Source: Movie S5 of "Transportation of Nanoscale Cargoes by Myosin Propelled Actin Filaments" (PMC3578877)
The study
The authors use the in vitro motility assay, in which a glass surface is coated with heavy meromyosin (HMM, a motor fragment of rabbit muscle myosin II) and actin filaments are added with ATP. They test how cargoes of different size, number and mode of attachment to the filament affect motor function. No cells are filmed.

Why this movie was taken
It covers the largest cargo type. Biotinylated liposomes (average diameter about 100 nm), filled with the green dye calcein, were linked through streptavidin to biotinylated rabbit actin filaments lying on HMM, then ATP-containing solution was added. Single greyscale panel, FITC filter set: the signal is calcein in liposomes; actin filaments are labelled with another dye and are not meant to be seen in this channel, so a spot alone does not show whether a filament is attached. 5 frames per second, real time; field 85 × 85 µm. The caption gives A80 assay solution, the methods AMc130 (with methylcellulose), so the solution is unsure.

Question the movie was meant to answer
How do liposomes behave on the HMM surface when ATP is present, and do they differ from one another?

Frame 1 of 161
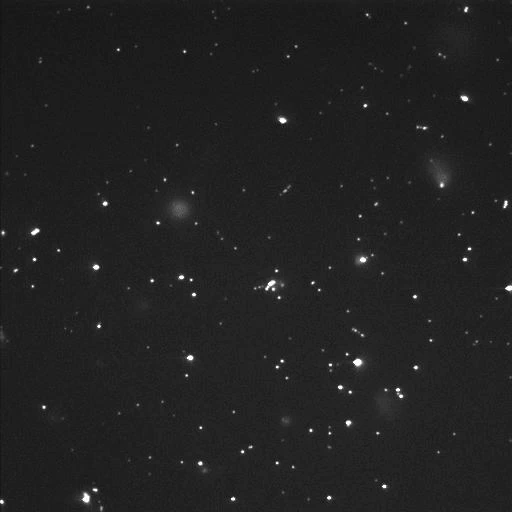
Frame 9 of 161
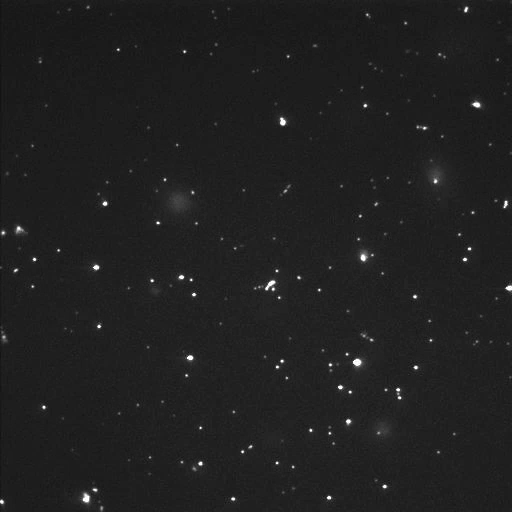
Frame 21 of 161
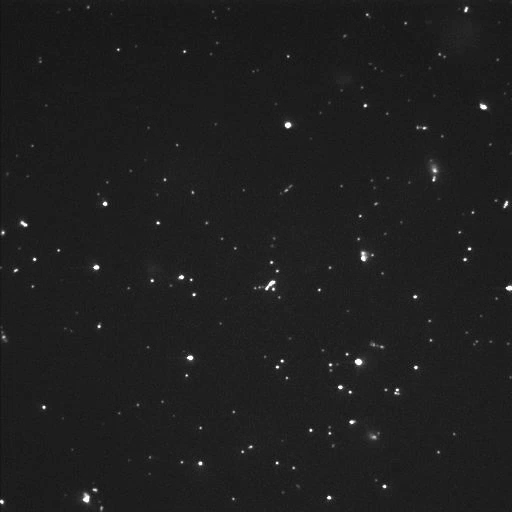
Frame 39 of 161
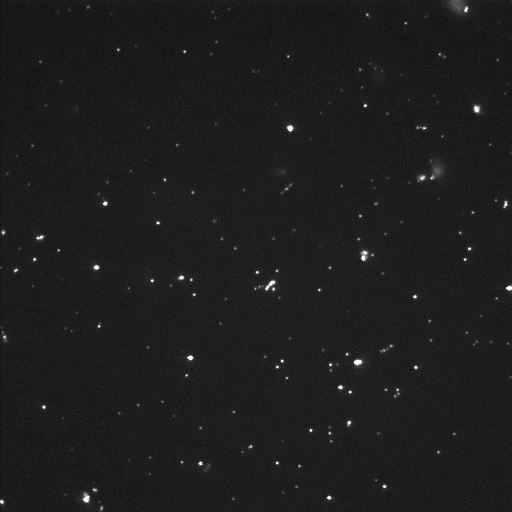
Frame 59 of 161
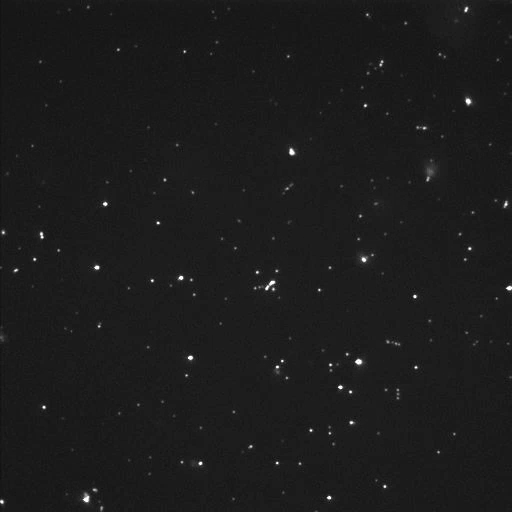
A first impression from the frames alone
The 'anchor' of the tethered chain creeps steadily one way for over 4 µm while its free part fluctuates. Seen: the sharp held end moves in nearly one direction by about 4 µm over 32 s, mostly in the first 28 s. It averages roughly 0.15 µm/s while the other end swings and blurs. Neighbouring single liposomes do not shift this way, so stage drift is unlikely. Inference: the held end may be a filament segment captured by a few heads, slowly towing a mostly detached filament or liposome chain. Alternatives are a slipping tether or biased rebinding. This would be a transport mode between 'tethered' and 'gliding', and the notes only mention the creep briefly.

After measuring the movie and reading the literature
Loosely held cargo chain advances in slow bursts
One string of dye-filled vesicles that looks tethered at one end has its held end inching a few micrometres one way in slow bursts with firm stops, which may be a filament pulled by only a few motors, but no test here proves the cause.

What cannot be tested comes first. Actin is invisible in this movie and no movie lacks ATP, so whether motors drive the creep is open. One mechanistic test was run and failed: the held end does not advance preferentially when the rest of the chain is blurred, once bleaching and time overlap are allowed for (rho -0.15, p=0.50).

What is seen is real but narrow. In the upper right, a chain of vesicles has a sharp end, later resolved as two close spots, followed by a brighter pair and a faint tail that swing in and out of focus. Against seven fixed spots with residual drift of at most 0.03 µm, this end shifts 4.8 µm towards the upper left, or 3.7 µm without its first 0.8 s, when it jumps in glare. Seed-free tracking forwards and backwards gives the same path. Displacement grows faster than diffusion and is straighter than random-direction steps (p about 0.004 or less for one hand-picked object).

The creep is not steady. Spells at about 0.1-0.4 µm/s are broken by two full stops of about 7 s. Part of the motion is a sideways swing while the chain turns. The tip moves away from the trailing chain in two of four moving spells, and not in the other two.

It is also rare. Three other tethered, fluctuating clumps stay within about 0.3 µm, so the count is 1 of 4 in this movie. None of three other movies shows the same thing. Movie S4 has a relative: an in-focus quantum-dot bundle that slides at about 0.4 µm/s and then halts. Six other moving objects in S5 reach 2-s peaks of 1.05-3.0 µm/s, against 0.69 for this chain.

The likeliest cause, at about even odds, is myosin sliding with only a short part of the filament engaged. A slipping tether, or drag from stuck links, remains possible.

The source paper already says that bulky cargo makes filaments detach temporarily and stop, and calls the effects generally all-or-none. Its liposome figures and scheme do not show this creep. Slow or lost sliding with few heads, and slowing by frictional links, are established. What is left as new is one slowly creeping tethered chain. A two-colour recording of such chains, with and without ATP and at several HMM densities, would decide.

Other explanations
(1) Passive slip or biased rebinding of the tether (about 0.3): for - sideways and pivoting moves, tip not consistently leading, one object; against - exponent 1.38, straightness 0.57-0.69, and three tethered comparators without a shift, though a firmer tether would explain those. (2) Normally engaged filament slowed by cargo sticking, dead heads or antiparallel cross-linked filaments (about 0.2): for - in S4 an in-focus bundle slides slowly and halts, and frictional links slow motility (PMC8560993); cannot be separated from the best explanation in this channel. (3) Stage drift: excluded by references. (4) Succession of different liposomes: unlikely after frame 5, since forward and backward seed-free tracks agree and the spot order is constant from about frame 67; not excluded for the frame 1-5 jump. (5) Flow: unlikely, movers head in many directions.

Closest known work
Nearest: PMC3578877 (opened), same movie: detachment and temporary stops with bulky cargo; left as new only the slow creep of the held end in one chain. PMC4995457 (opened, passages): below a minimum number of HMM the filament diffuses away and continuous sliding is lost; no cargo. It cites Uyeda, Kron and Spudich 1990, 'slow sliding movement of actin over low densities of heavy meromyosin' (seen as a title in its references; not opened): few heads give slow sliding. PMC8560993 (opened, passages): velocity depends on head number and is slowed by alpha-actinin links; no cargo. PMC6494787 (opened, passages): dead heads lower speed and motile fraction. PMC5524339 (opened, only the abstract matched): intermittent movement with rare strongly binding heads. PMC3413815 (opened, passages): review of cargo transport, including liposomes on bundles. PMC12056559 (abstract only): simulated filaments pinned at one end; the pin does not move.

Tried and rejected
Steady creep: rejected, two stops of about 7 s and 6.6 s. Stage drift: rejected. Hand seeding as the source of the track: rejected. Lift-off of the chain as the switch for advance: not supported after detrending (rho -0.15, p=0.50), and in f129-161 the tip stands still while the chain still swings and blurs. Tip always leading: rejected. Creep as a general feature of tethered objects: rejected, 1 of 4; the three comparators were chosen by eye. Other movers as the same slow regime: not supported, six followed reach 2-s peaks of 1.05-3.0 µm/s (the follower may hop between neighbouring spots). Automatic linking: of 228 tracks of at least 25 frames, 182 moved <0.4 µm, 11 moved 0.4-1.5, 35 moved >1.5 (identities can break). S6 and S3 as replicates: unusable.

